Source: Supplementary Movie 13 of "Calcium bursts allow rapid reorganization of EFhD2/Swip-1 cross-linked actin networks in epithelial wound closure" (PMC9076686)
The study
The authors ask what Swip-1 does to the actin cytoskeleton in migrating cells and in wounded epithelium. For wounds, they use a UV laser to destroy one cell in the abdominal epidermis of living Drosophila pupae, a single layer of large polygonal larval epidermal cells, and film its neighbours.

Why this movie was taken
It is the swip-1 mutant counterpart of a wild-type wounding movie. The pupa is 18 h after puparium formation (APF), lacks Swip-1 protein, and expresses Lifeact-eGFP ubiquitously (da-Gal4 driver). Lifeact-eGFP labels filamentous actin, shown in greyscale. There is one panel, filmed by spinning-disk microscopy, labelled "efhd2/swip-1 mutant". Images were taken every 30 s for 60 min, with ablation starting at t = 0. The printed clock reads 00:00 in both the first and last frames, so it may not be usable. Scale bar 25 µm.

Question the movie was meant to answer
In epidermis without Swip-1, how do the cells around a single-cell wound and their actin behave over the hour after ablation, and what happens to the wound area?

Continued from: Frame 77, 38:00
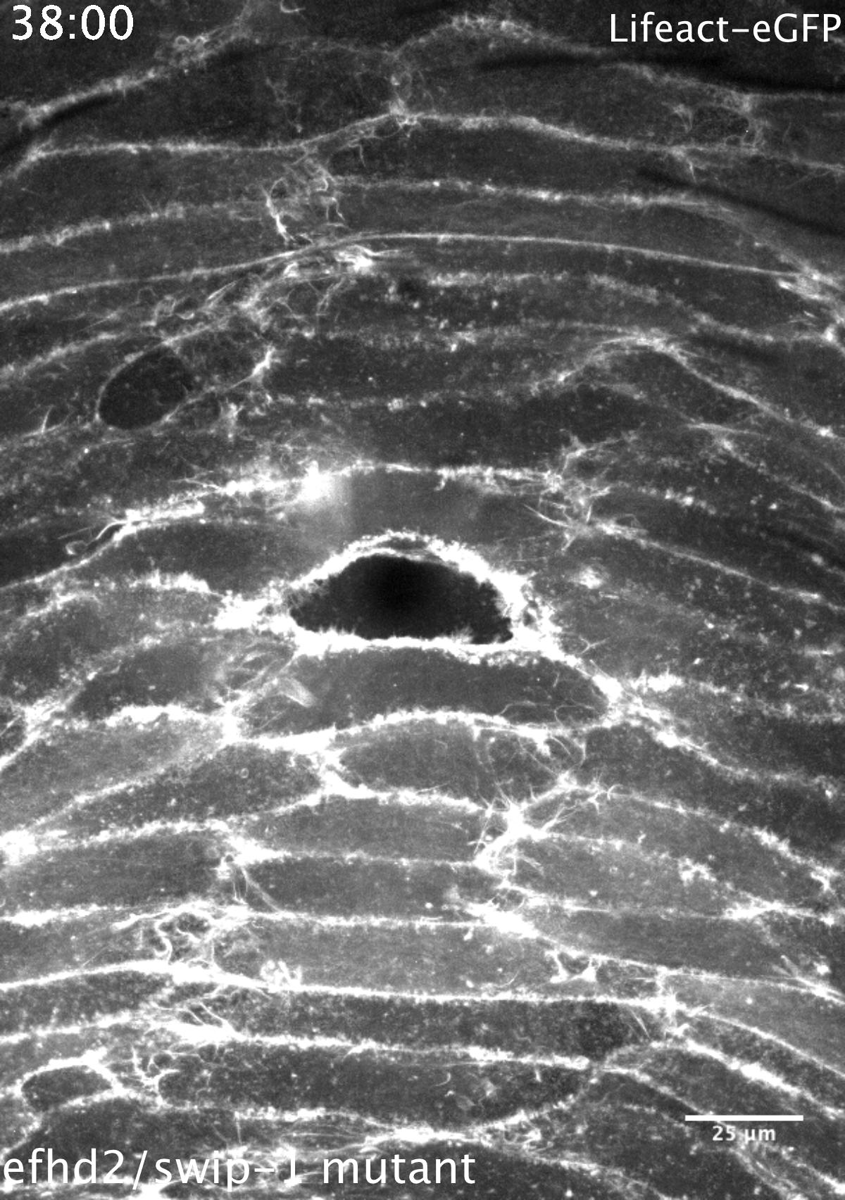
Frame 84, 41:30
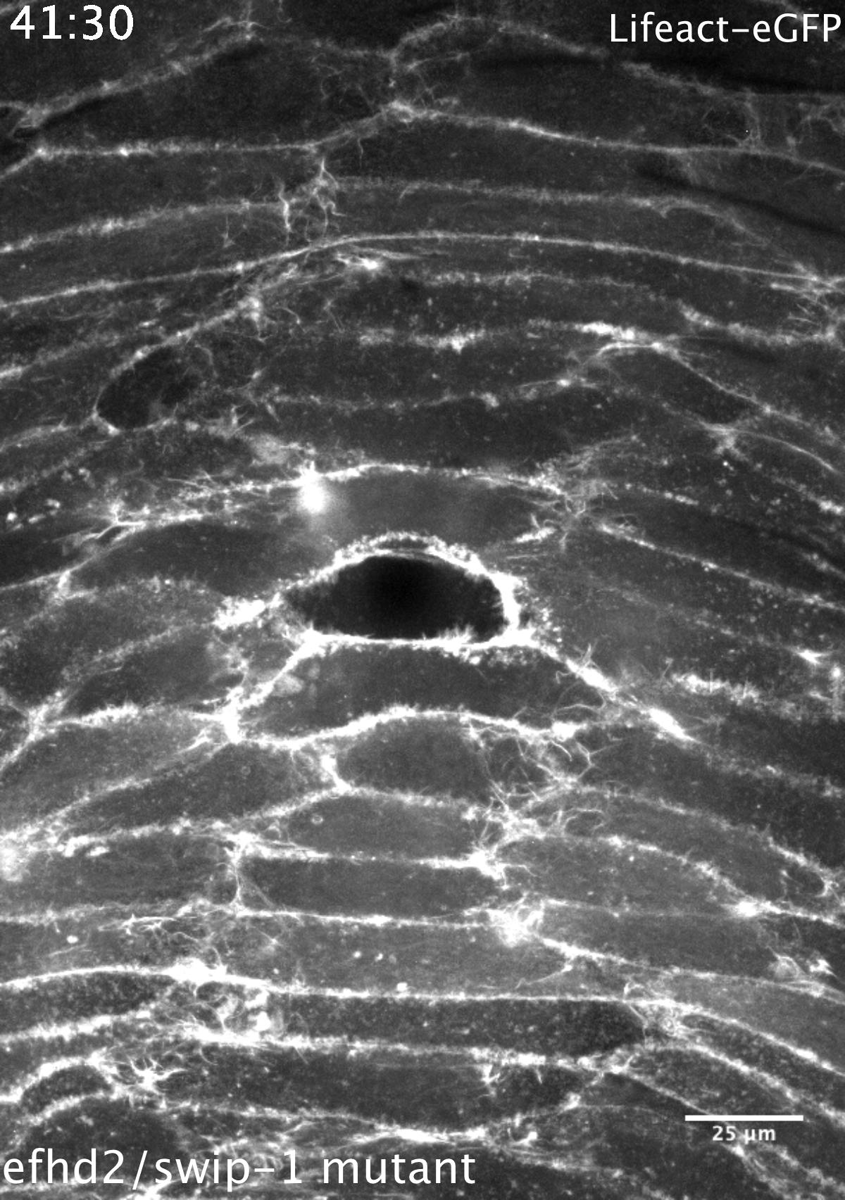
The neighbours are pulling the wound's right end into a tighter edge while the left corner holds. On the right, ragged corner actin condenses from about 40:00 into a compact bar across the gap's end, which gains perhaps 2 µm. On the left, the actin beside the zipped mass loosens into a weakly filled, pointed web, yet the open gap does not lengthen there by more than about 1 µm. The facing edges therefore stay bridged while the actin between them turns over. The upper arch also thins, partly through general dimming.

Against that dimming, the neighbour below sharpens its side borders: loose bundles running from both lower wound corners consolidate into nearly straight, actin-rich lines. Tension passing from the margin into these junctions could align filaments this way, but tension is not measured.

Several rows below, one corner mass splays into loops by 40:00, while another flares at 41:00 and is already weakening at 41:30. Corner remodelling thus continues without Swip-1, with no visible link to closure.

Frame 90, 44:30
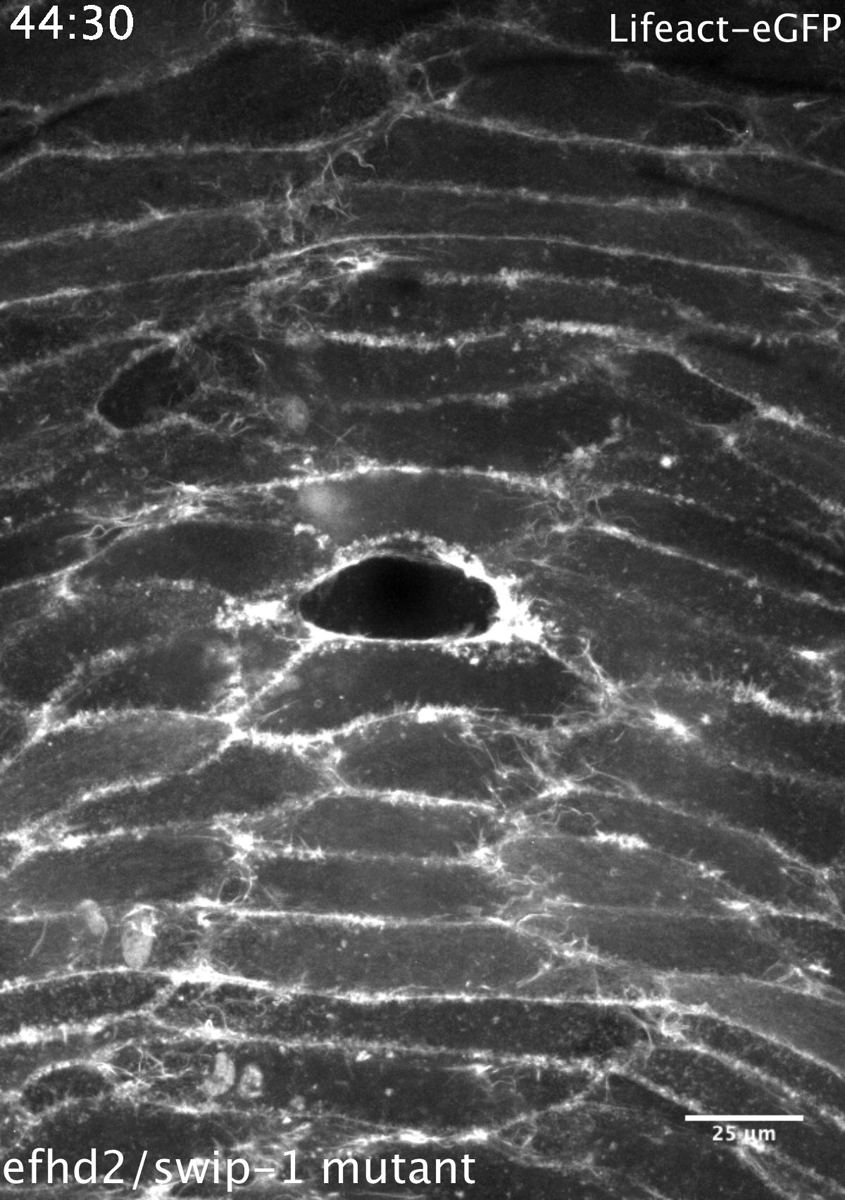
The neighbours are turning the wound into a smaller, smoother oval. At the left corner, the pointed web fills and ends in a rounded, actin-rich edge, gaining roughly 2 µm. At the right end the actin mass thickens and gains 2-3 µm. Along the lower edge most inward spikes are lost by 44:30, leaving a thin, taut-looking line, which would fit a shift toward contraction, although general dimming contributes. Closure stays corner-led and slow.

The straight bundle running from the lower right corner breaks into loose curves after 43:00, so the alignment I linked to tension at 41:30 was not maintained.

Several rows below, two pairs of rounded bodies, roughly 5–13 µm long, appear between 42:30 and 43:00, then stay nearly in place. The larger one shows actin ribs. They may be hemocytes settling under the epidermis, or rapidly assembled epidermal actin structures; nothing here identifies them. The bright body above the wound fades to a diffuse glow.

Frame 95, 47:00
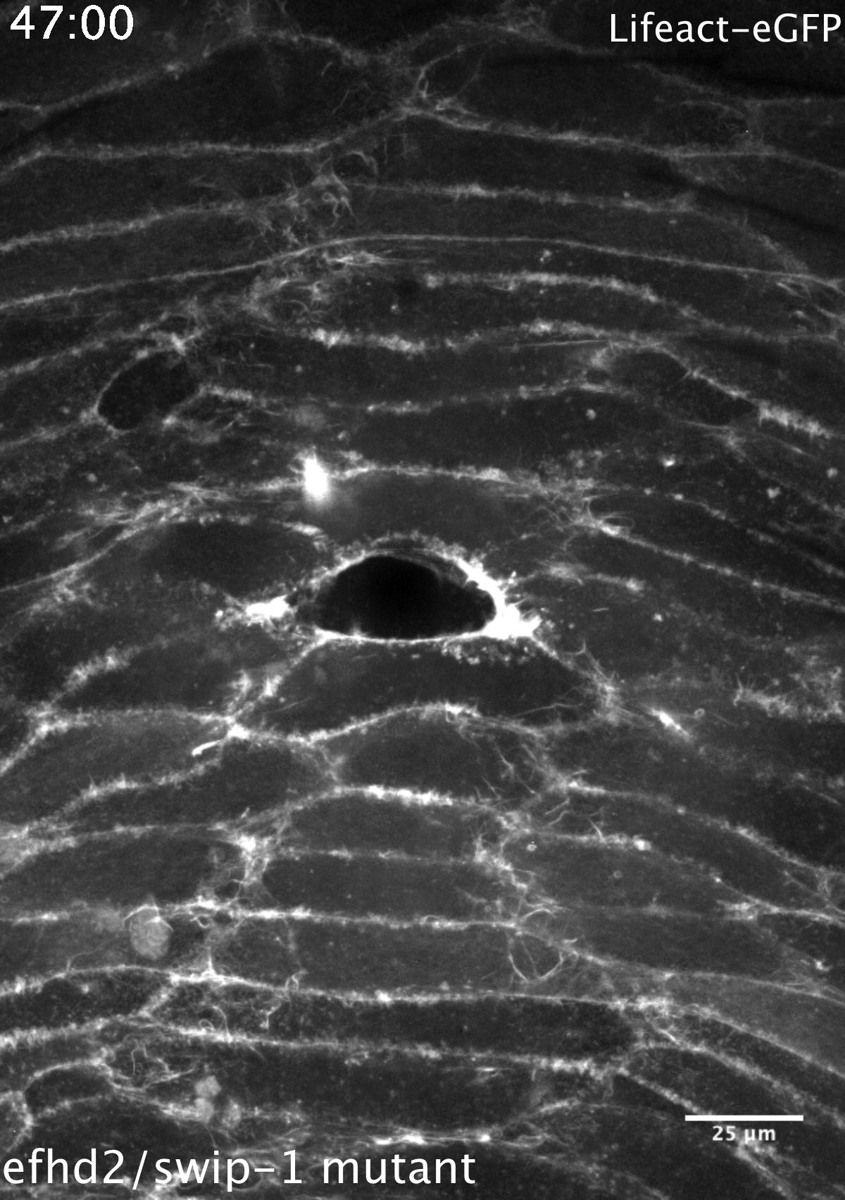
The neighbours now extend thin actin into the wound from two sides. From the upper right arch, a thin inner arc separates from the thick belt by 46:00, with weaker Lifeact-eGFP between them, and it persists to 47:00. This probably marks a shallow lamellipodium, though a sloping wound wall would look similar. At the left corner the rounded rim of 44:30 dissolves, but a weakly filled web reaches about 4 µm further into the wound beyond the compact mass. The old rim was thus replaced rather than lost, and the clear opening shrinks by about 13%. The lower edge barely advances, gaining only a few short inward spikes.

The structure above the wound changes from a diffuse glow to a spiky focus at 46:00, then a very bright spindle on the border, shifting a few micrometres away from the wound. Several rows below, the rounded bodies shift and reshape and the smaller upper one disappears, favouring motile cells, possibly hemocytes, over fixed epidermal structures. A short actin rod also lengthens at the lower left corner of the neighbour below, despite general dimming, so local bundling continues without Swip-1.

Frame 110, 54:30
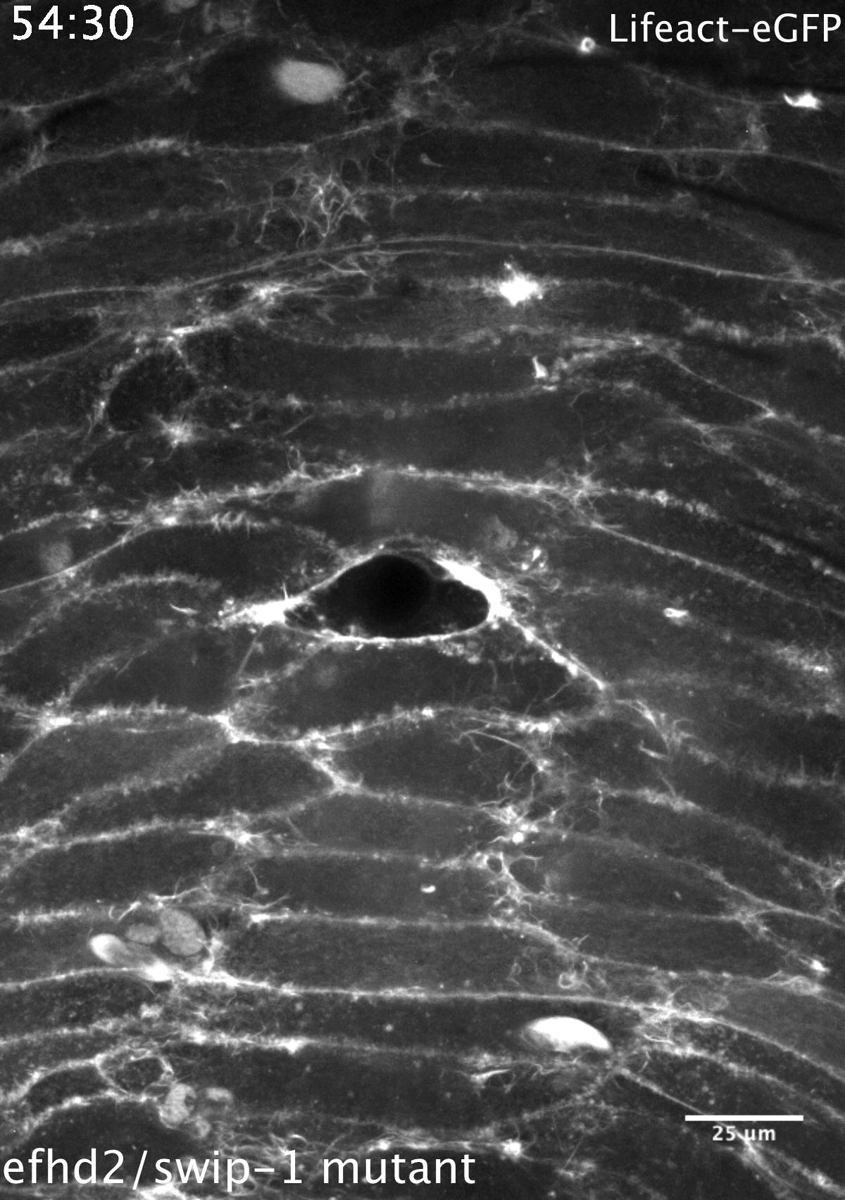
The neighbours keep closing the wound, but slowly, as they reshape it. At the left corner a thin actin strand bridges the facing edges by 48:30, leaving a small web-filled pocket behind it. The strand fades by 53:00, and by 54:30 the pocket tapers to a point, yet the clear opening does not spread back into it. Along the upper right, the belt condenses into a thick, smoother bar and the right end gains almost 2 µm, while the lower edge bows outward into a continuous curve. From 51:00, a faint, scalloped actin layer covers more of the right interior, leaving the darkest area narrower. It could be a thin lamellipodium, but a sloping wound wall is also possible. The clear opening shrinks by about 9%.

The junction leading away from the lower right corner again becomes a straight, actin-rich line. The alignment lost at 44:30 was therefore reversible, and fluctuating tension is plausible though unmeasured.

The spindle above the wound lasts until 49:30, then leaves only a diffuse streak nearby. Several smooth, oval bodies appear or cluster elsewhere, and one far below enlarges to about 17 µm. Their turnover favours motile cells, probably hemocytes, but they do not gather at the wound.

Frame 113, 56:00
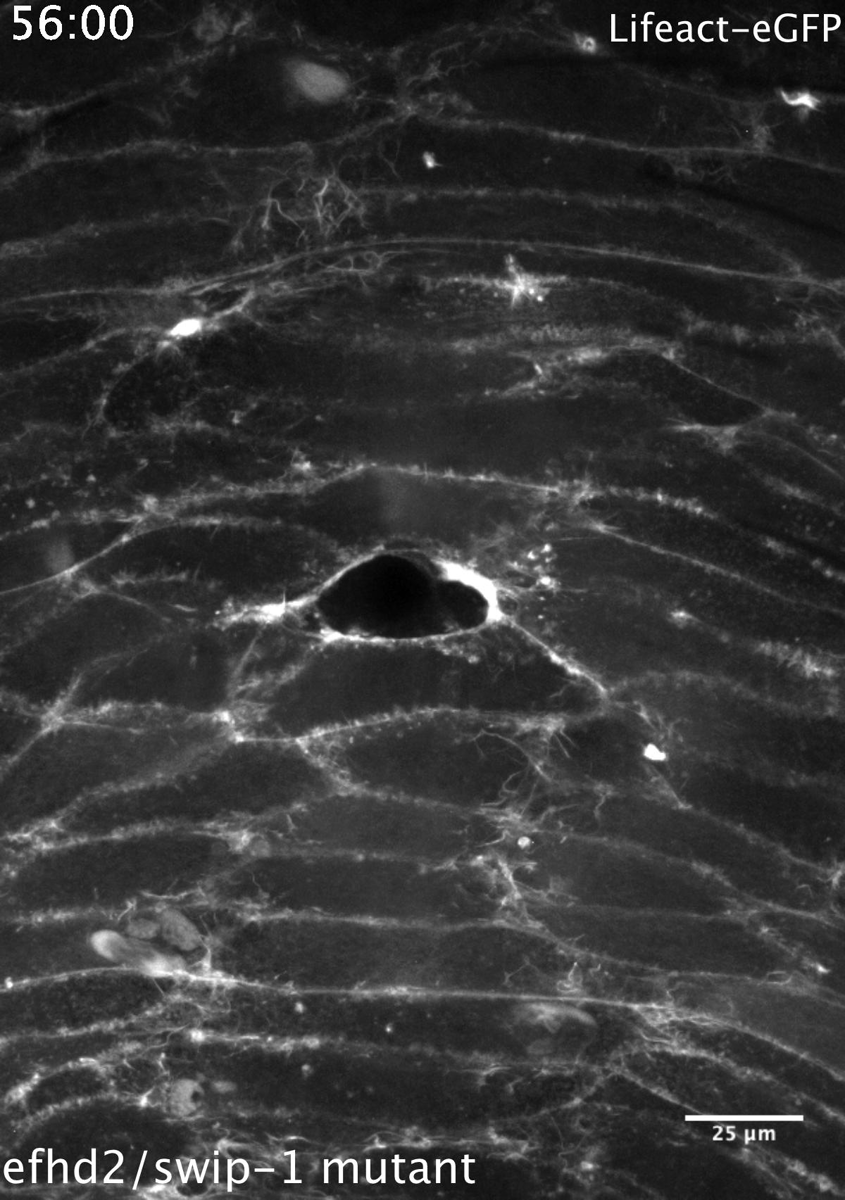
The neighbours are filling the pocket at the wound's left corner, while the rest of the margin barely advances. The point that had drawn out there by 54:30 gives way to a more rounded end as its thin web covers the tip, shortening the outer outline by a few micrometres. Protrusions seem to bridge the narrow corner first and fill the pocket behind them afterwards, which would fit stepwise zipping. At the right, the belt bulges inward and a thin inner rim divides the opening into two lobes, which would fit a shallow, uneven protrusion, although a sloping wall is still possible.

Elsewhere, mutant cells quickly compact and disperse actin despite general dimming. A rod about 7 µm long appears by 55:00 beyond the lower right junction and shortens into a wedge. A border patch at upper left condenses by 55:30, while a star-shaped focus above the wound opens into weaker spikes. The large bright body far below fades mostly after 55:00, consistent with a motile cell leaving focus.

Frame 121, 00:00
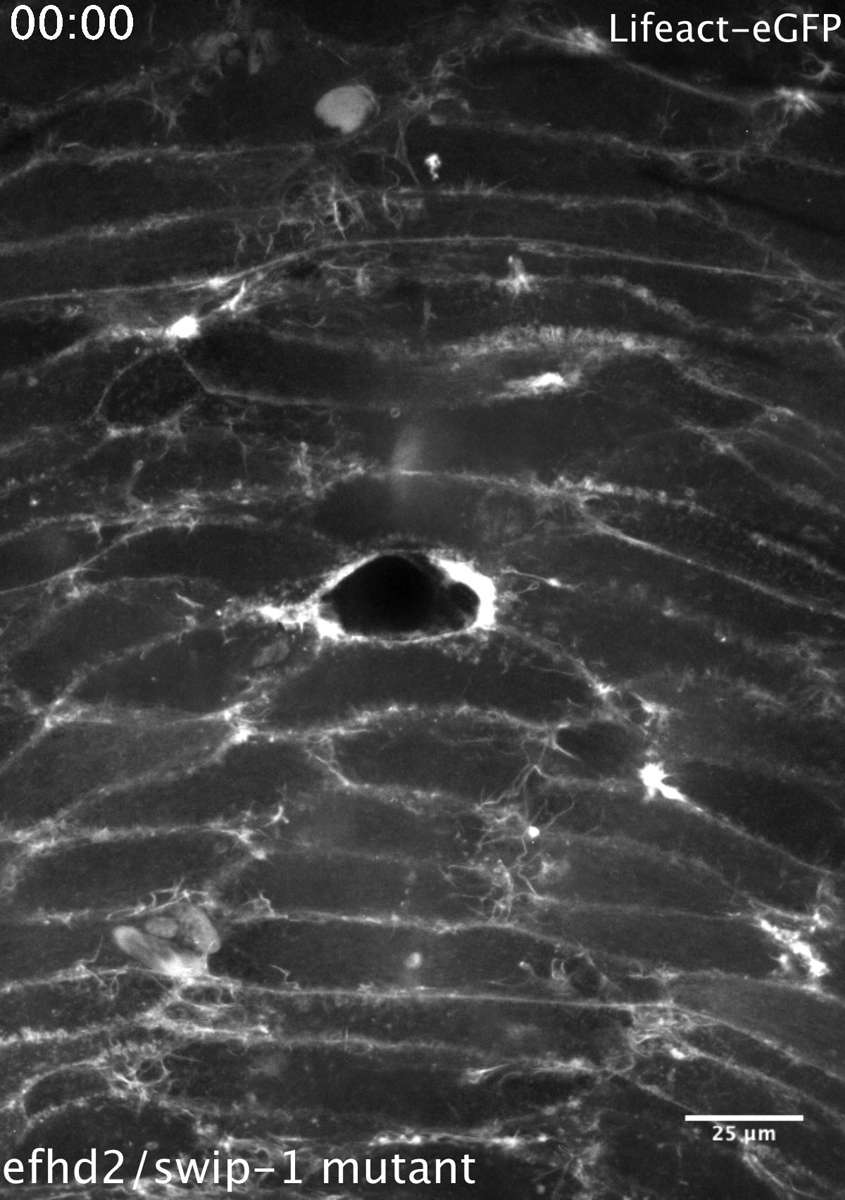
After an hour (the reset clock follows 59:30), the neighbours are still drawing the wound in from both ends but have not closed it. A dark opening roughly 30 by 16 µm remains inside a thick actin belt. At the left corner, loose web becomes a denser, blunt actin mass from about 58:00, filling the pocket there and gaining 2-3 µm; the right end gains about as much, so the clear opening loses roughly a tenth in four minutes. The arch and lower edge barely move. Swip-1 loss therefore does not prevent actin recruitment, protrusion or lasting advance along the wound's long axis. The wild-type wound does not close fully within the hour either, but its remaining opening is less than half this size.

The straight junction leading from the lower right corner loosens and dims again despite general brightening, so its alignment is repeatedly lost. Farther along that line, a compact focus grows a tail from 57:30 and becomes a spiky mass about 10 µm across. Another corner, several rows below, fills with clumped bundles. These local surges probably reflect rapid actin assembly and bundling away from the margin, without visible benefit to closure.

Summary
Larval epidermal cells form a barrier whose actin lies mainly along junctions. In other studies of this epidermis, neighbours of a killed cell close the gap with early lamellipodia and then a contractile ring (PMC11519390). Here, without Swip-1, the dead cell's cortex fragmented within 1-2 min, and its neighbours built a continuous, comb-like actin belt about 5 µm deep by 05:00. Distant cells also showed a brief actin rise. From 09:30 much of the belt thinned, to under 4 µm by 19:00, and it never regained its early depth, although long separate spikes appeared by 25:00.

The wound outline hardly changed for the first 15 min, then shrank steadily, mostly after 30:00, from about 1300 µm² to 570 µm². Its length fell from about 70 to 37 µm, but its height only from about 26 to 22 µm. The neighbours therefore drew in mainly from both ends, leaving an actin-rich seam at the left. At that corner, strands bridged the gap and the pockets behind them filled later (46:00-58:00). The wound remained open at the end, about 30 by 16 µm inside a thick belt.

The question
Mutant neighbours recruit actin rapidly and protrude, so Swip-1 is not essential for either. What differs from the wild-type movie is persistence and speed. The wild-type outline fell to about 70% of its 5-min area by 15 min, 55% by 20 min and 46% by 30 min; the mutant was at 100%, 92% and 85%. The wild-type belt grew from about 3 to 7 µm deep while the mutant belt thinned. By the end the outlines had nearly converged (about 45% against 37%), but the mutant's clear opening, about 325 µm², was more than twice the wild type's. Neither wound closed fully within the hour. This fits a role for Swip-1 in sustaining crosslinked edge actin, and agrees with the authors' later review, which describes a role in early lamellipodia and defective constriction in mutants (PMC10070769). It remains one pupa per genotype, with unequal starting wounds; replicates and rescue are needed, and contraction was not measured.

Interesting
1. The wound closes along its long axis, probably by zipping at the corners (35:00, 48:30, 58:00). The wild-type wound also shortens mainly lengthwise, so this geometry is not a mutant feature; the delay is. I am confident of the shortening, less of zipping. Imaging E-cadherin-mCherry with Lifeact, and cutting the belt by laser, would separate new junctions from cable contraction.

2. A second-row border facing the wound forms a spiked front from 23:30 and loses it by 35:00. A fringed front also appears below the wild-type wound from about 28:00, so Swip-1 is not needed for it. Distant cells may receive directional mechanical or chemical cues. Mosaic Lifeact would show which cell protrudes; calcium imaging and junction cuts would test the cue.

3. Multicellular corners repeatedly build and disperse curled bundles, some already present before wounding. Wild-type corners do this too, so they may be general actin-remodelling sites. Before wounding, mutant borders look more fringed and bundled than wild-type ones, which deserves counting in unwounded mutant, wild-type and rescued pupae, with a hemocyte marker to exclude motile cells.

